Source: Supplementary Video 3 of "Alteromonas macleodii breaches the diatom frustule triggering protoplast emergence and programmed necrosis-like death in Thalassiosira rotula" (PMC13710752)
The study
The authors grow the marine diatom Thalassiosira rotula (strain CCMP 3096) together with the marine bacterium Alteromonas macleodii (ATCC 27126), and use microscopy, flow cytometry and RNA sequencing of both partners to study how they affect each other.

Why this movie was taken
It is part of the description of bacterial behaviour in co-culture, and looks at bacteria in a field that includes a lysed diatom cell. It is a single greyscale panel of transmitted-light microscopy, with no fluorescent marker. In this study diatom cells are classed as cylindrical (in the silica shell, or frustule), protoplast (spherical, out of the frustule) or lysed. The clock at top left gives seconds since the recording began and runs from 0 to 2 s; a figure made from what appears to be the same 45 frames gives 1.8 s. Playback is slowed. Time since the start of co-culture is not stated, nor is whether this diatom culture had other bacteria. Scale bar 50 µm.

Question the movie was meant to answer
How are the bacteria distributed, and how do they move, relative to the diatom cells in the field, including the lysed one?

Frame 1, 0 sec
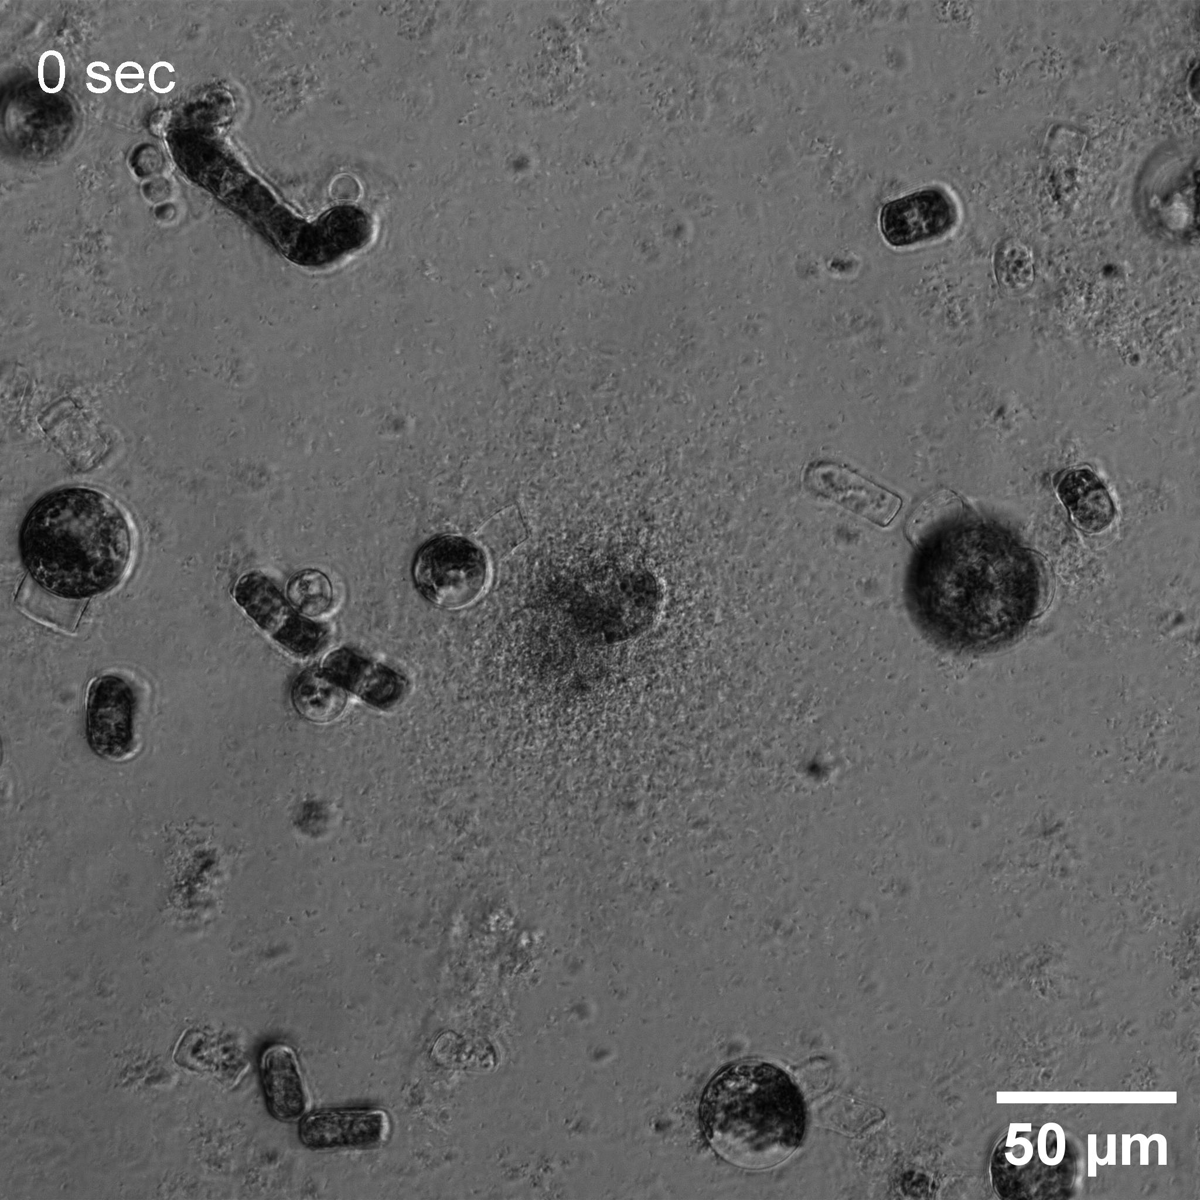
The field holds two partners: *Thalassiosira rotula*, a photosynthetic diatom that normally lives inside a rigid two-part silica frustule, and bacteria about a micrometre in size, presumably mostly *Alteromonas macleodii*. From other work, *A. macleodii* is a copiotroph that swims with a polar flagellum and grows quickly on algal sugars, amino acids and other organic matter. An intact diatom leaks these slowly, whereas a lysing one releases them in a burst that diffuses outward as a steep, short-lived gradient. The recording probes whether bacteria gather and swim differently around such a source.

Already the diatoms span all three states. Some remain cylindrical and pigmented. Others are spherical protoplasts, several with a clear, emptied frustule still beside them, as if the cell had slipped out. The central cell has lost its boundary on one side, leaving a dark, granular remnant with one rounded edge. Fine particles crowd around it, densest within about 40 µm and thinning gradually to 70–90 µm, while intact cells and protoplasts lack comparable halos, even the protoplast lying inside the fringe of this cloud. That pattern fits bacteria accumulating at leaked nutrients, but spilled organelles probably contribute near the remnant. A still image cannot separate the two; self-propelled movement would identify swimmers.

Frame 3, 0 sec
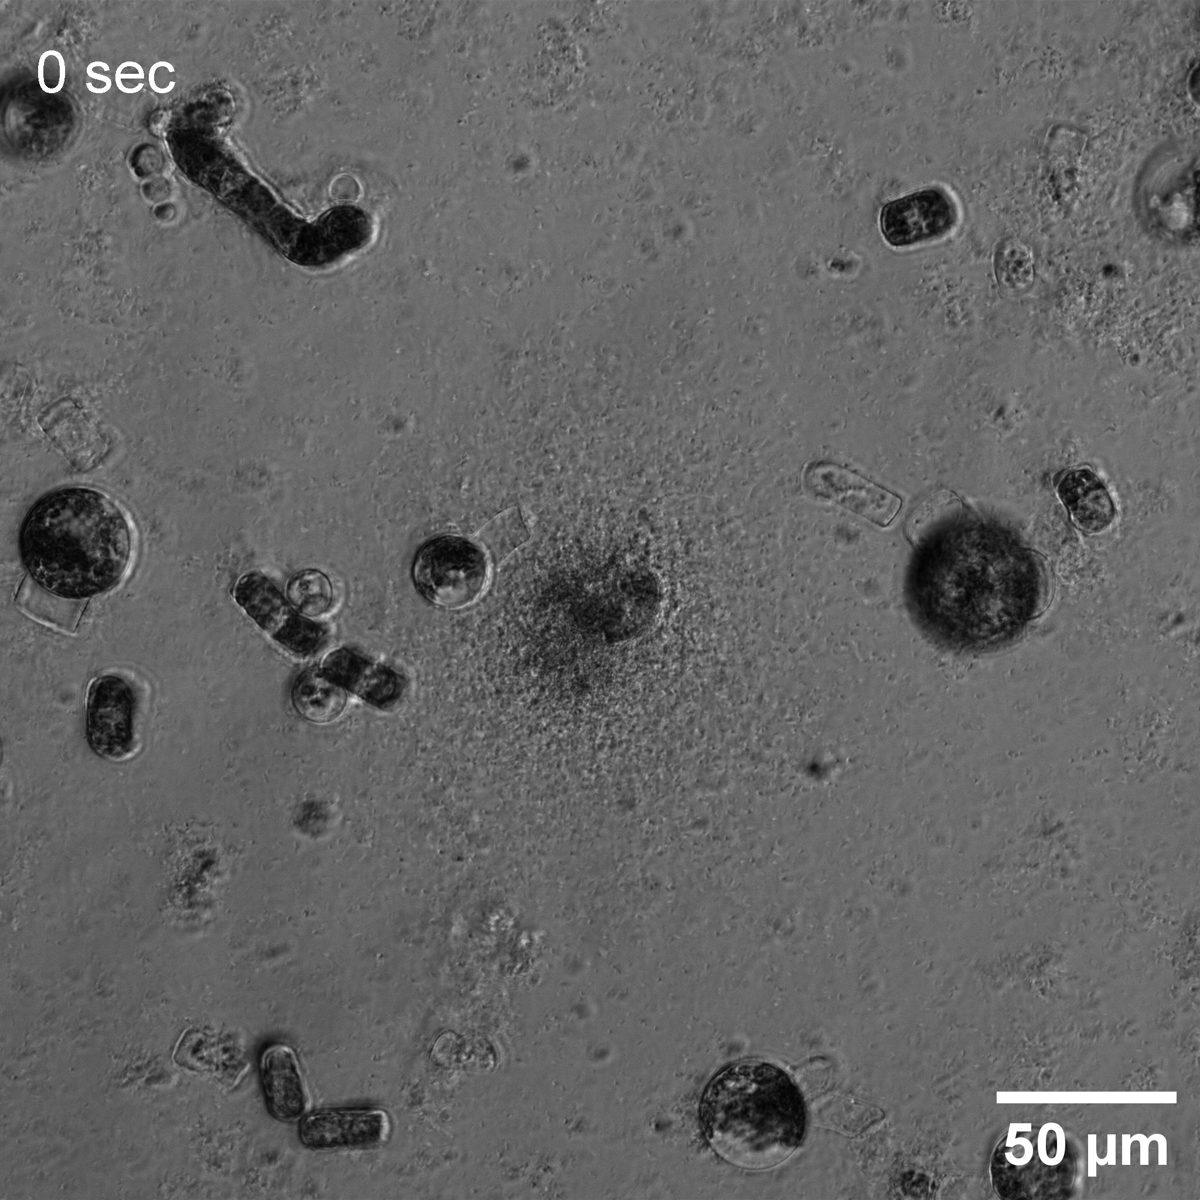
The particles around the lysed diatom are in rapid motion, which identifies swimming bacteria, not spilled organelles, as the main content of the halo. In about a tenth of a second, by the frame count, the halo's fine grain rearranges throughout, while the intact cylinders and the debris patches hold position and the neighbouring protoplast shifts by no more than about 0.2 µm. Bulk flow is therefore unlikely.

Brownian motion should shift a micrometre-sized body only a few tenths of a micrometre in this time and would leave most of the micrometre-scale texture recognisable. Instead the halo loses more than half of that texture from one frame to the next, which calls for speeds of roughly 15–35 µm per second, well within the range of swimming marine bacteria. Individual paths cannot be followed through the crowd, so direction remains open there.

The cloud keeps its extent and its dense core, so bacteria are probably exchanging places within a crowd that had already gathered. The interval is too short to show net recruitment, and whether chemotaxis holds them there is still inference.

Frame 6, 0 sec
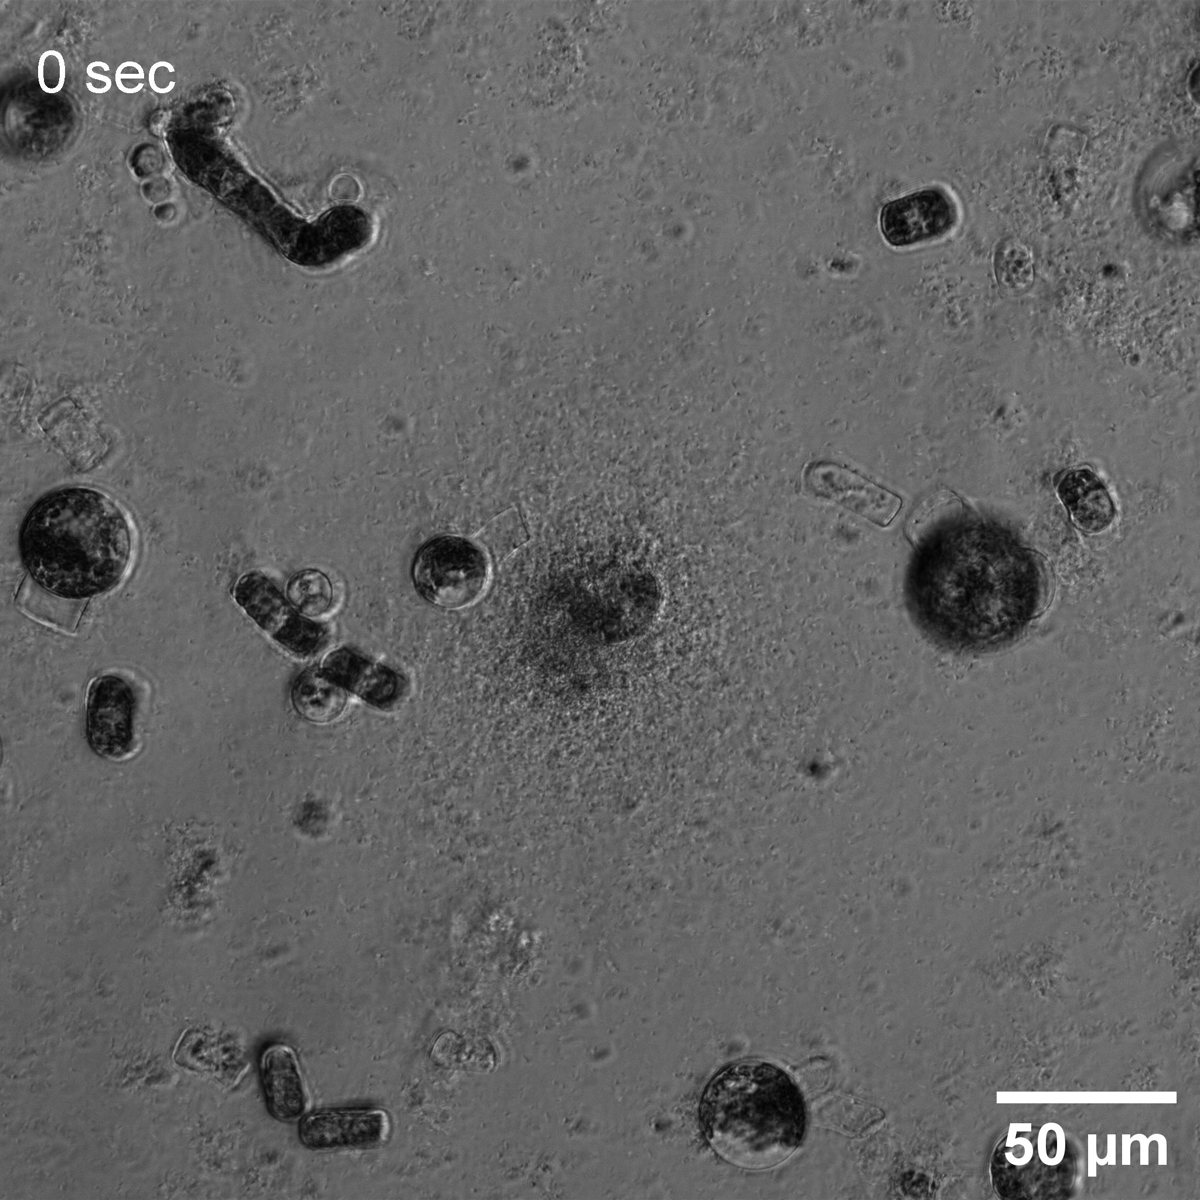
The bacterial crowd around the lysed diatom keeps turning over locally without growing or dispersing. Over roughly another 0.15 second by the frame count, the fine grain rearranges again, including in the densest part beside the remnant. The remnant keeps its rounded edge, and the adjacent protoplast and its emptied frustule shift by no more than about 0.2 µm. The moving particles are therefore not carrying the remnant with them, and no further rupture is visible.

A steady outline is not yet evidence of retention. Bacteria swimming at about 20–40 µm per second would need two seconds or more to cross even the halo's radius, so undirected swimmers could not have dispersed yet. Small nutrients, however, diffuse about 50 µm in roughly a second. If chemotaxis maintains the crowd, the remnant is probably still leaking, or slower-diffusing polymers and fragments are prolonging the supply. The bordering protoplast still gathers no separate halo, consistent with its membrane holding in most of its contents.

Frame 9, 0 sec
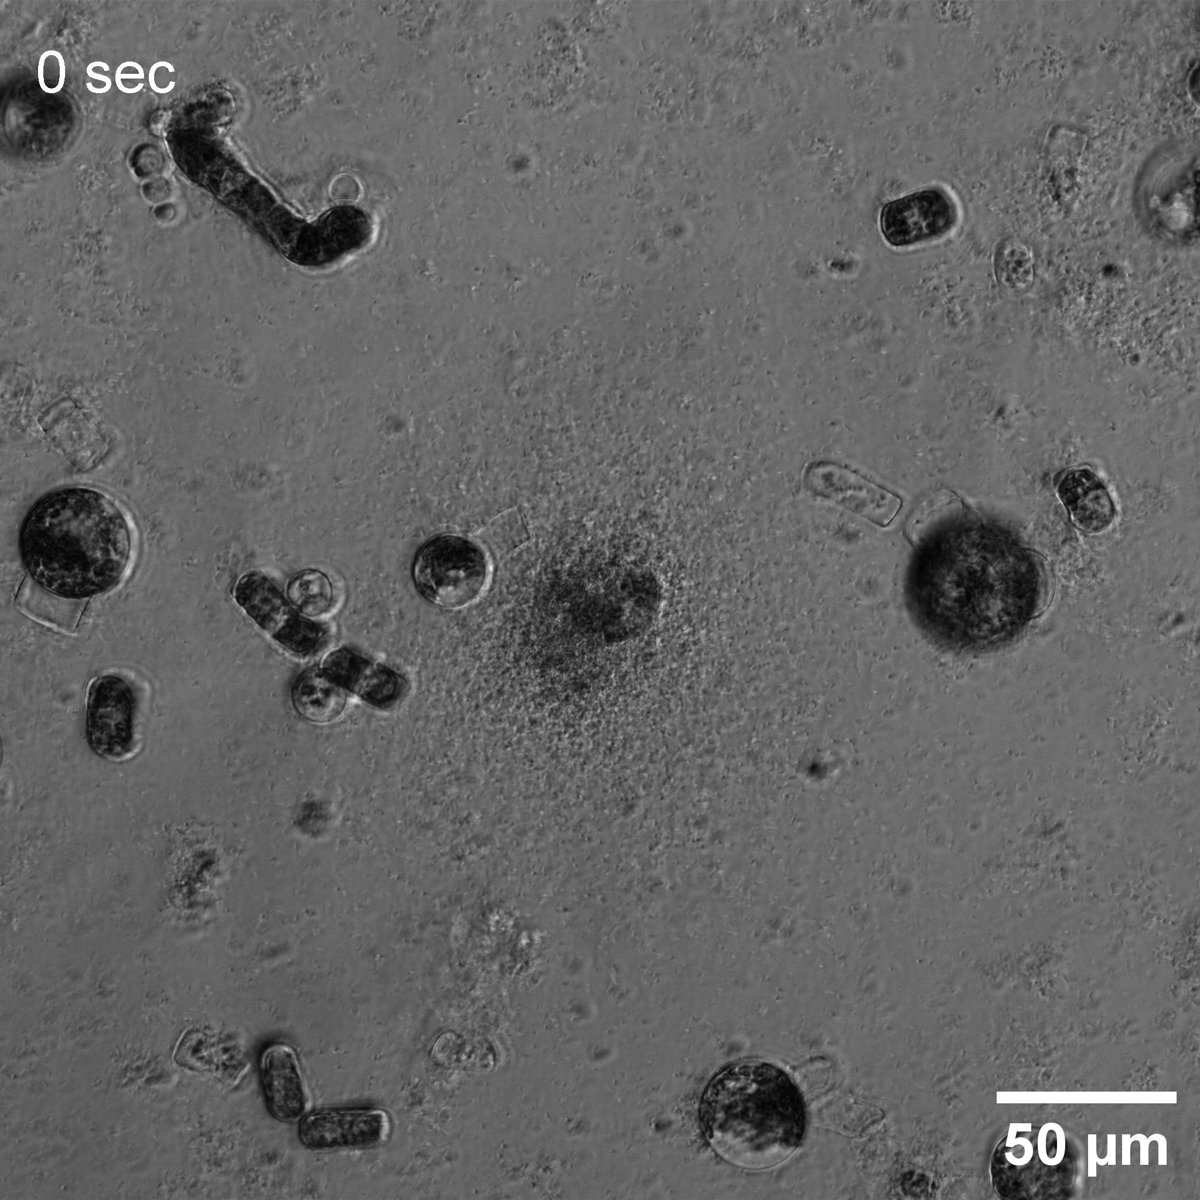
The bacteria keep exchanging places around the lysed diatom, with no net gathering or dispersal over roughly another 0.15 second. The halo's fine grain and the dark mottling beside the remnant change from moment to moment. This mottling probably reflects bacteria briefly overlapping or crossing the focal plane, rather than fresh leakage, because it shows no steady spread and the remnant's rounded edge stays in place.

The crowd is lopsided: at the same distance, the moving-particle signal is roughly two to four times stronger on the side where the diatom has lost its boundary than beyond the surviving rounded edge. That would fit bacteria following solutes escaping mainly through the open side, although cell contents spilled there could also darken the area.

The empty frustules elsewhere have no comparable halo. Silica walls alone therefore do not appear to hold a crowd, consistent with leaked organic matter being the attractant. Whether individual swimmers turn back at the halo's margin, as chemotactic retention would predict, cannot be resolved here.

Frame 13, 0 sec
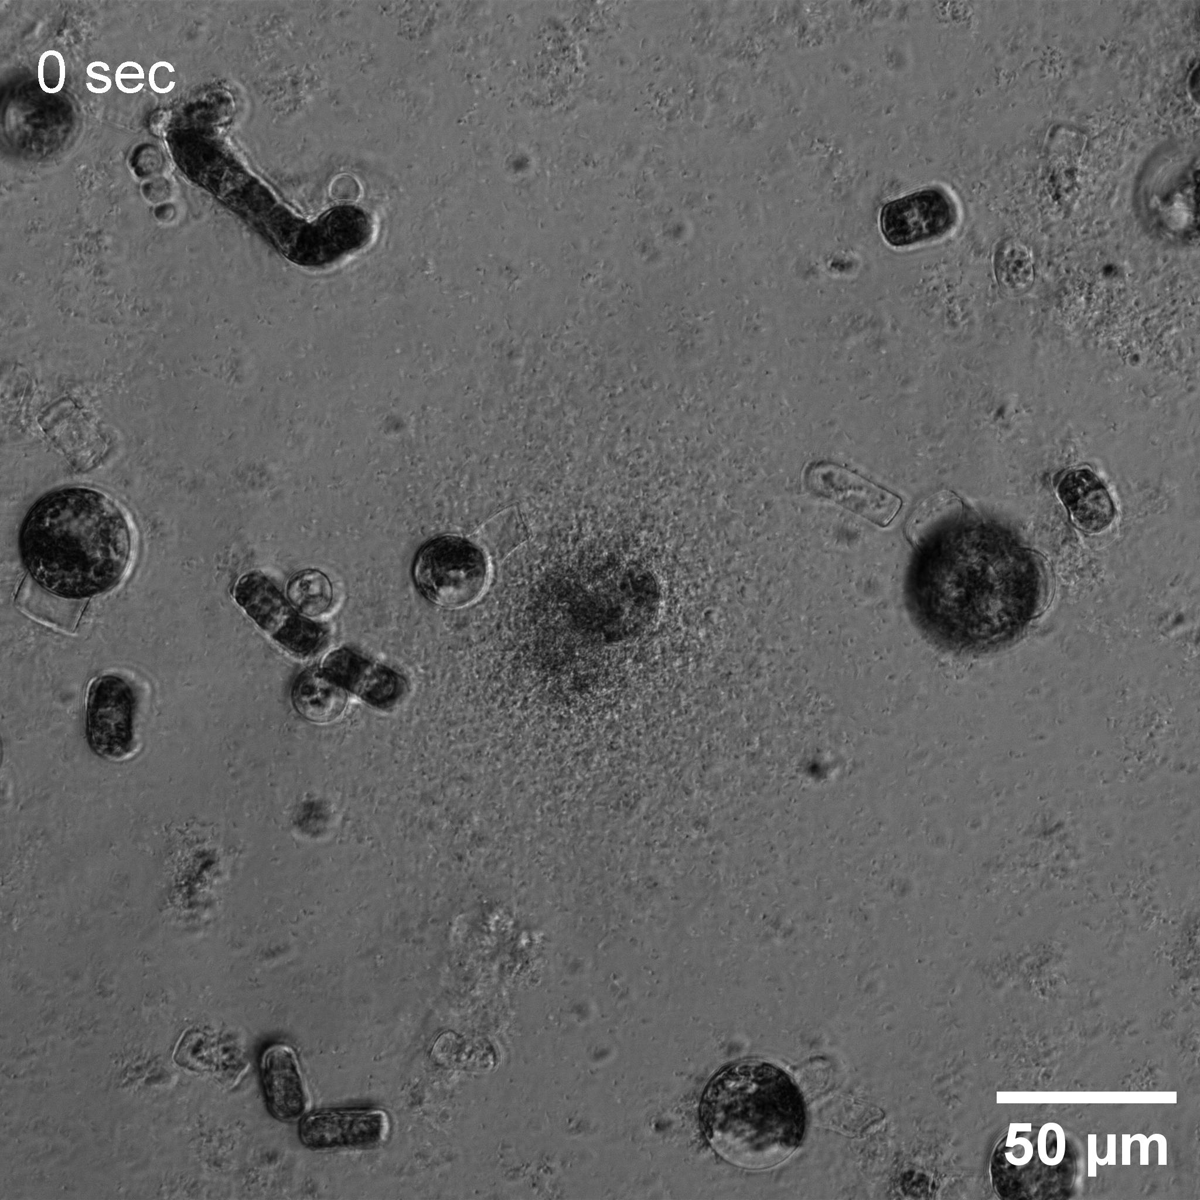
The bacteria continue to exchange places around the lysed diatom, and the crowd neither gathers nor disperses measurably over this interval of about 0.2 second. The grain rearranges from frame to frame, even next to the remnant, so much of the crowd is probably free-swimming rather than attached or embedded in a stiff gel. Lighter gaps open and close over the dark core while the rounded edge stays put, which suggests shifting bacterial overlap rather than new rupture.

The halo fades gradually into the sparse particles of the surrounding water, with no sharp margin. Out there single bacteria can be followed for a few tenths of a second, and many make nearly straight runs at around 20 µm per second, some at 40 or more. This confirms that the water holds swimmers. A freely exchanging population biased toward a source would give such a fading profile, though so would spilled material spreading outward. About 0.6 second has now passed, enough for a typical straight swimmer to cover only 10–15 µm, a small part of the halo's radius. The stable outline therefore does not yet demonstrate chemotactic retention.

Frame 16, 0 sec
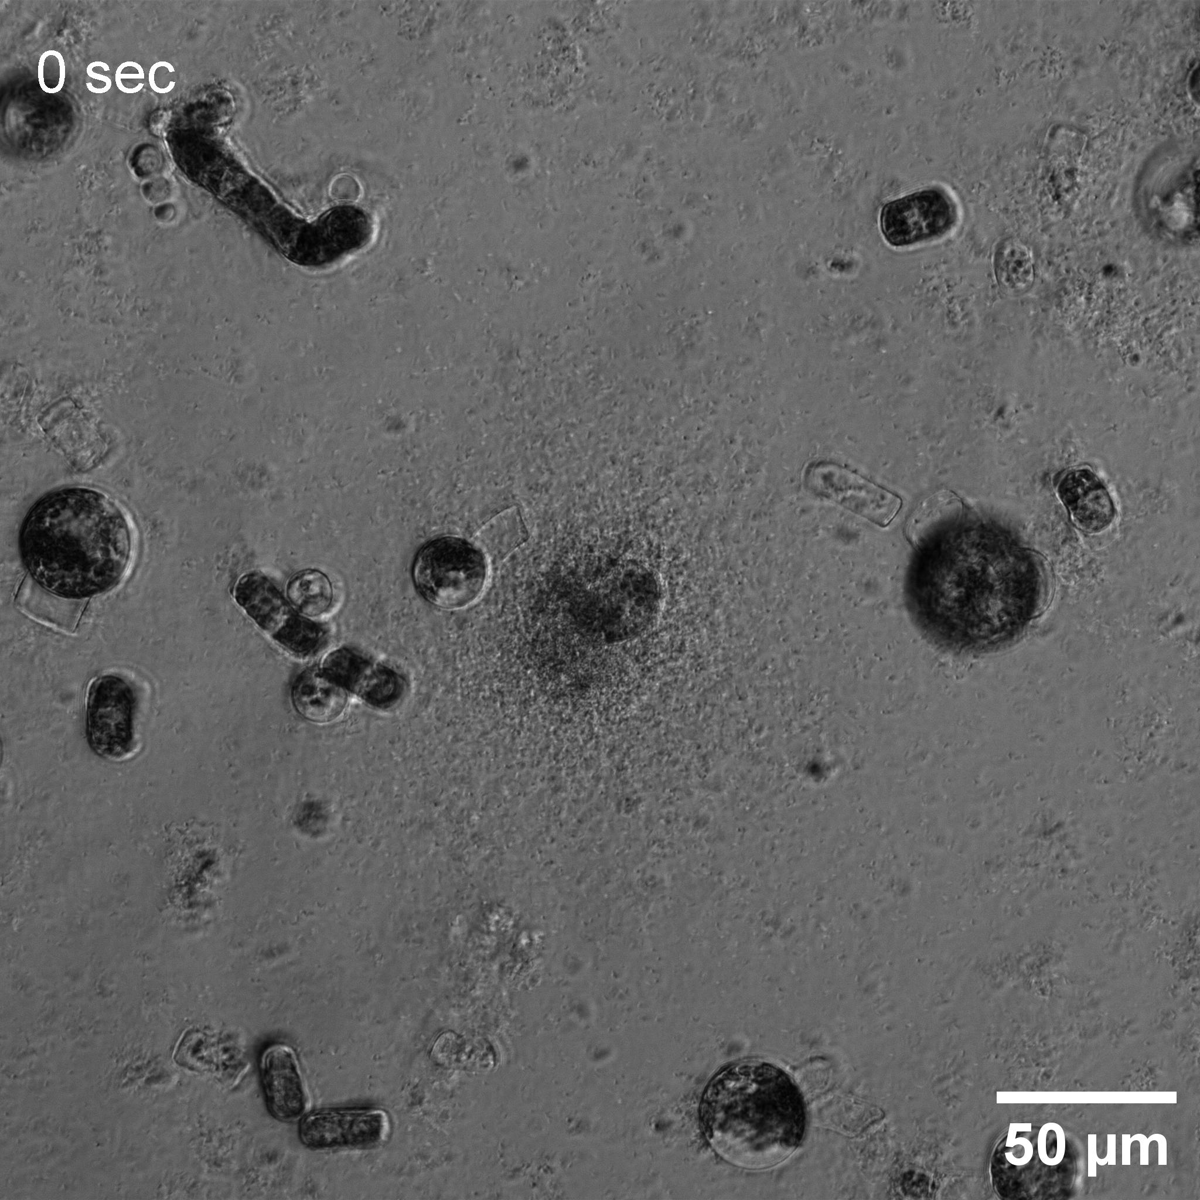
The bacteria keep swimming within the crowd around the lysed diatom, with no net gathering or dispersal over roughly another 0.15 second. The remnant's rounded edge has not moved. The protoplast at the crowd's fringe and its emptied frustule rock together by about 0.3 µm, while diatoms elsewhere stay fixed. Bacterial collisions could do this, but so could Brownian motion of a cell that is not stuck down.

The granular clumps elsewhere offer a useful comparison. They keep their texture while the halo's grain reshuffles, so image noise cannot explain the halo's motion. Some may be collapsed diatoms. Others may be bacterial biofilm: in another recording of this study, stationary granular patches of biofilm grow over about a day while the diatoms beside them are still cylindrical, and this *A. macleodii* strain is known to aggregate readily (PMC11325263). None has a comparable moving cloud. If some are remnants of earlier lysis, their soluble contents may already have diffused away or been eaten, which would make the swimming crowd a response to fresh leakage rather than to dead material in general. That history is a guess, because neither the age of the clumps nor the moment of lysis was recorded.

